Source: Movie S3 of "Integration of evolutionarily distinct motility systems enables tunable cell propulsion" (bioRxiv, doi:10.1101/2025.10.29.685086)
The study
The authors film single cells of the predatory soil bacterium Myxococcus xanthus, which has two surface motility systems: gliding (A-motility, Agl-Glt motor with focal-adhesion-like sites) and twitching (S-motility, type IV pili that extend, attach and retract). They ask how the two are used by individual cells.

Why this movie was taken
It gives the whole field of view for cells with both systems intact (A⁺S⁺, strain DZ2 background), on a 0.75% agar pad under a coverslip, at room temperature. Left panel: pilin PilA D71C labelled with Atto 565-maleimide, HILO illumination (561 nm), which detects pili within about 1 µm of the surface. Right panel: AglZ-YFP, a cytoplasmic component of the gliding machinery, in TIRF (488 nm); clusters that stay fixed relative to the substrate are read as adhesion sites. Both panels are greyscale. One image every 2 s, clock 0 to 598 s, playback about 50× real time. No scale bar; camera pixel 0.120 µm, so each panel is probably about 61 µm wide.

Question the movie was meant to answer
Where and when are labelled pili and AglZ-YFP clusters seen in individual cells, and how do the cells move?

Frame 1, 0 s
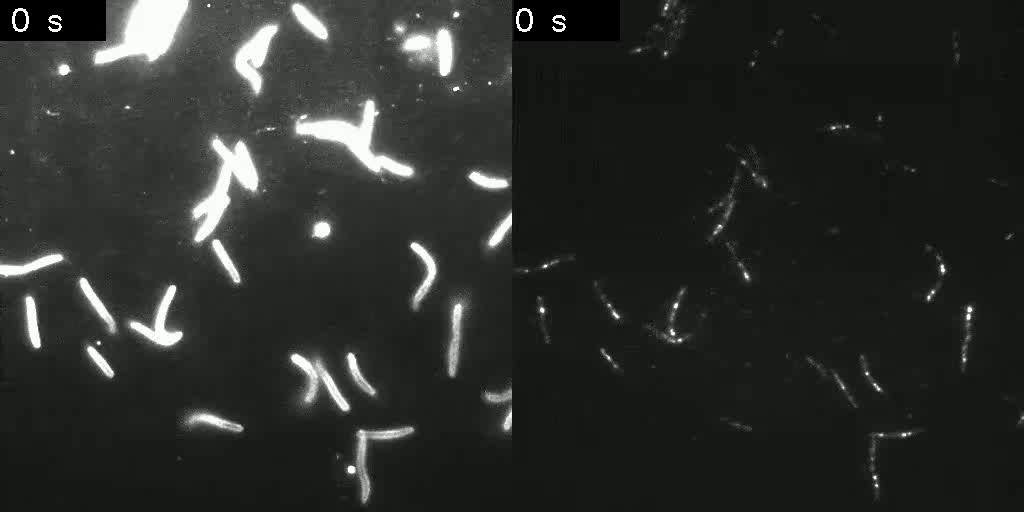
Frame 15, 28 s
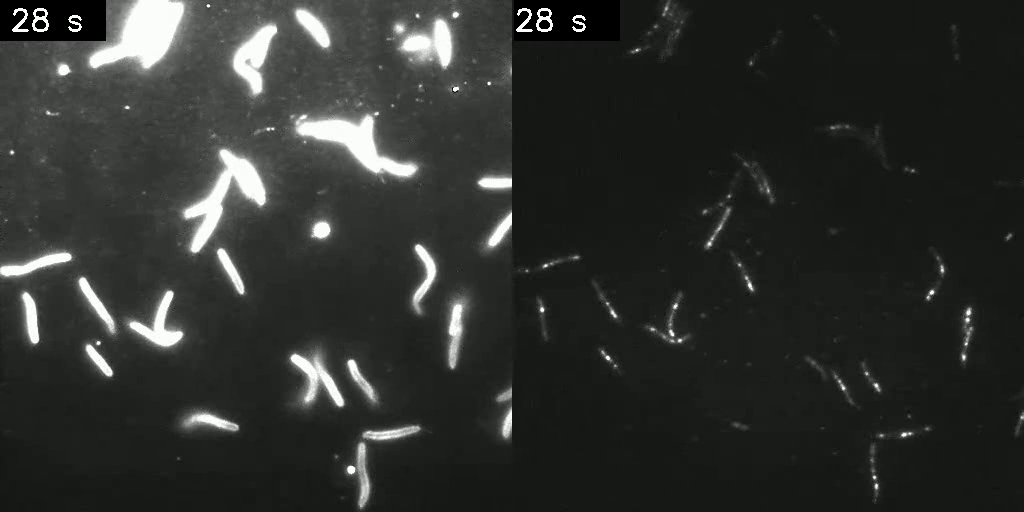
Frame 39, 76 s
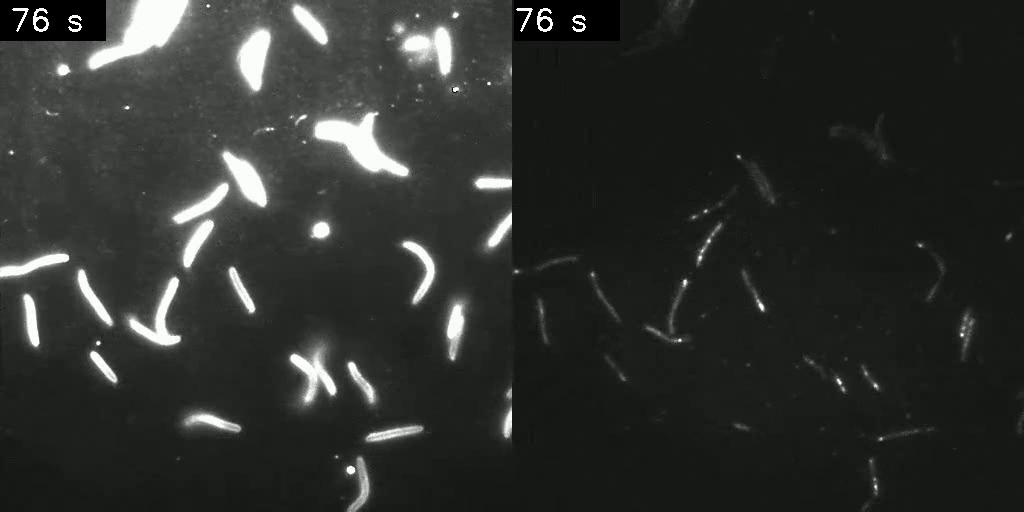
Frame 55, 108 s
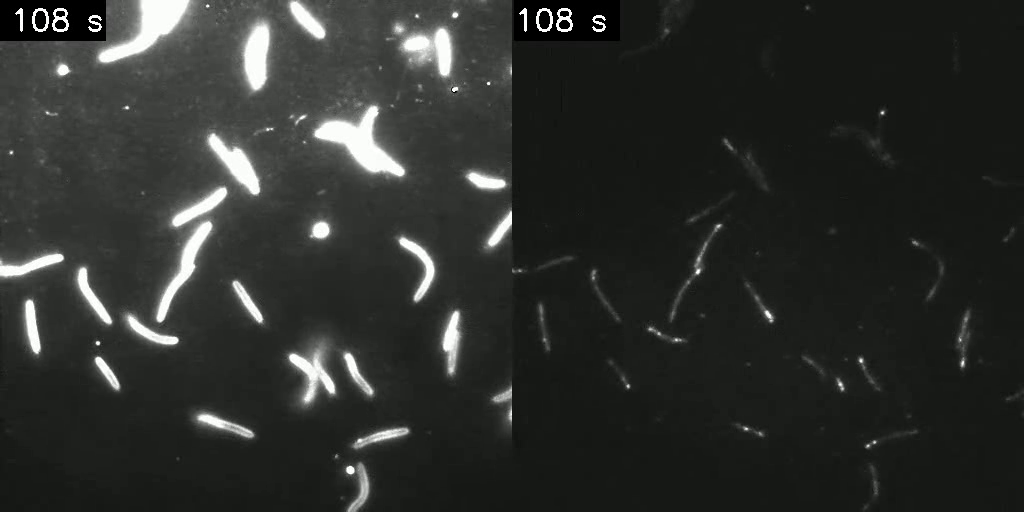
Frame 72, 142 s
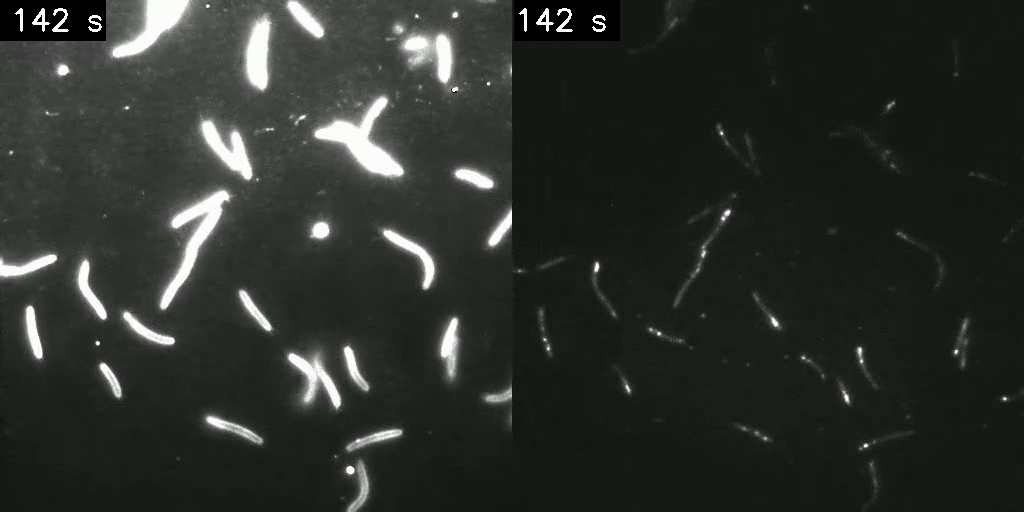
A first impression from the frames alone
Spatially separated cells reverse within about 18 s of one another. Seen: cells that do not touch change direction between about 44 and 62 s, with no shift of the substrate. Later reversals are more scattered, with a looser group of turns, starts and stops near 200 s. Inference: independent reversal timers should rarely bunch like this, so a shared cue early in the recording is plausible (onset of 488/561 nm light, oxygen or heat change, a mechanical settling of the pad). The isolated rod did not join, so the cue would not be absolute. Chance bunching in one field is possible.

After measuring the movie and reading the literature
Separate bacteria reverse together soon after filming starts
In one field of gliding and twitching Myxococcus cells, 9 of 11 trackable cells turned round between 36 and 62 s of a ten-minute recording while the field's gliding-motor clusters faded and later came back, which suggests a shared trigger that no test here can identify.

The tests that would name a cause cannot be run here: there is no replicate full field, no delayed or absent laser, no frz mutant on this pad and no record before illumination. What follows is one field.

Myxococcus cells move along their long axis and now and then swap front and back. Cells that do not touch are expected to do so independently. I tracked separable cells and projected movement on each cell's own axis. Of 11 trackable at 40 s, nine reversed between 36 and 62 s, seven of them in the reader's 44-62 s. Two did not: the isolated rod turned near 204 s, and another cell only sped up. Two of the nine lie at the image edge and one had just left a neighbour. Random shifting of each cell's times seldom gave such bunching (p = 0.0002-0.003 for 18 s). Beads were stable and cells moved in opposing directions, so neither drift nor flow explains it.

The gliding channel agrees within this field. AglZ-YFP cluster signal fell about 38% between 20-34 s and 66-82 s, in every band, and partly recovered by 136-160 s. Bleaching is therefore not the whole cause. Since clusters normally relocate in a reversal, this is probably the same event, not independent proof of a trigger.

A second group at 184-206 s does not hold up well: p runs from 0.025 to 0.16 with window, and only three of eight first-group cells still in view took part. I do not claim a reset clock.

Other movies do not establish a repeat. In S4, same strain and pad, two featured cells from outside this field turned at about 56-76 s, but they were chosen by the authors, and a neighbour kept its direction until at least 120 s. S4A's AglZ signal rose early. S8, in a chitosan chamber under 488 nm, shows neither early reversals nor an AglZ fall; its surface and labelling differ.

A shared cue remains likeliest (about 80%). Light onset is possible (35%): the authors mention phototoxic doses in pilus imaging, and cells lower in the field tended to turn later. But that trend weakens without one cell, is not significant for 561 nm background and runs the wrong way for 488 nm. Settling of pad, heat or oxygen is at least as likely (40%); chance keeps about 15%.

Fig. 1, Fig. S1 and the passages read do not report this timing. The nearest paper opened, PMC10803039, covers stiffness-dependent reversal frequency. What is left as new is the near-simultaneous reversal of separate cells early in one recording.

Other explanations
1. Mechanical, thermal or oxygen settling after mounting (about 40%). For: mean reversal frequency depends on substrate stiffness. Against: no substrate jump at the event. Not distinguishable from light here.
2. Chance bunching (about 15%). For: one field, post-hoc finding, 2 of 11 cells did not turn, weak second group, outside cells only 2 of 3. Against: scan p 0.003 or less, AglZ fall in all bands.
3. Flow, drift or stage shift (under 2%). Against: opposing directions and stable beads.
4. Bleaching or display scaling as whole cause of the AglZ fall (under 5%). Against: recovery at 136-160 and 450-480 s. Bleaching may still contribute.
5. Contact signalling (under 5%). For: cell 19 had just left a neighbour. Against: spacing 6.6 um or more between turning cells.

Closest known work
Opened: PMC10803039, a model of periodic reversal (about every 12 min) and its dependence on substrate stiffness, citing Zhou and Nan 2017 and Guzzo 2018. Same: a shared physical condition alters reversal in this species. Left as new: near-simultaneous reversal of separate cells, in one field, soon after recording starts.
Abstract only, not opened: PMC3459850, rippling by side-to-side contact signalling; same coordinated reversal, differs in needing contact. PMC8156234, light-triggered carotenoid synthesis; same light response, differs in being gene expression. PMC2907295, Frz-controlled pole-to-pole oscillation; likely machinery, no shared timing.
Six searches of open titles and abstracts found no report of start- or light-triggered synchronous reversal.

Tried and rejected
Flow or drift: rejected. Bleaching as the whole cause of the AglZ fall: rejected on recovery. Light-dose gradient: 561 nm not significant, 488 nm opposite to expectation. Second wave at 184-206 s: not robust to window, 3 of 8 cells. AglZ fall as a general feature of early recording: not upheld; S4B falls, but S4A rises to about 105 s (partly because a neighbour enters the crop), S2B falls to about 100 s, S2C drops only in the first 20 s or so, S2A and S8 rise. Joined cells: kymographs only, not counted. S2C tracks: too fragmented.

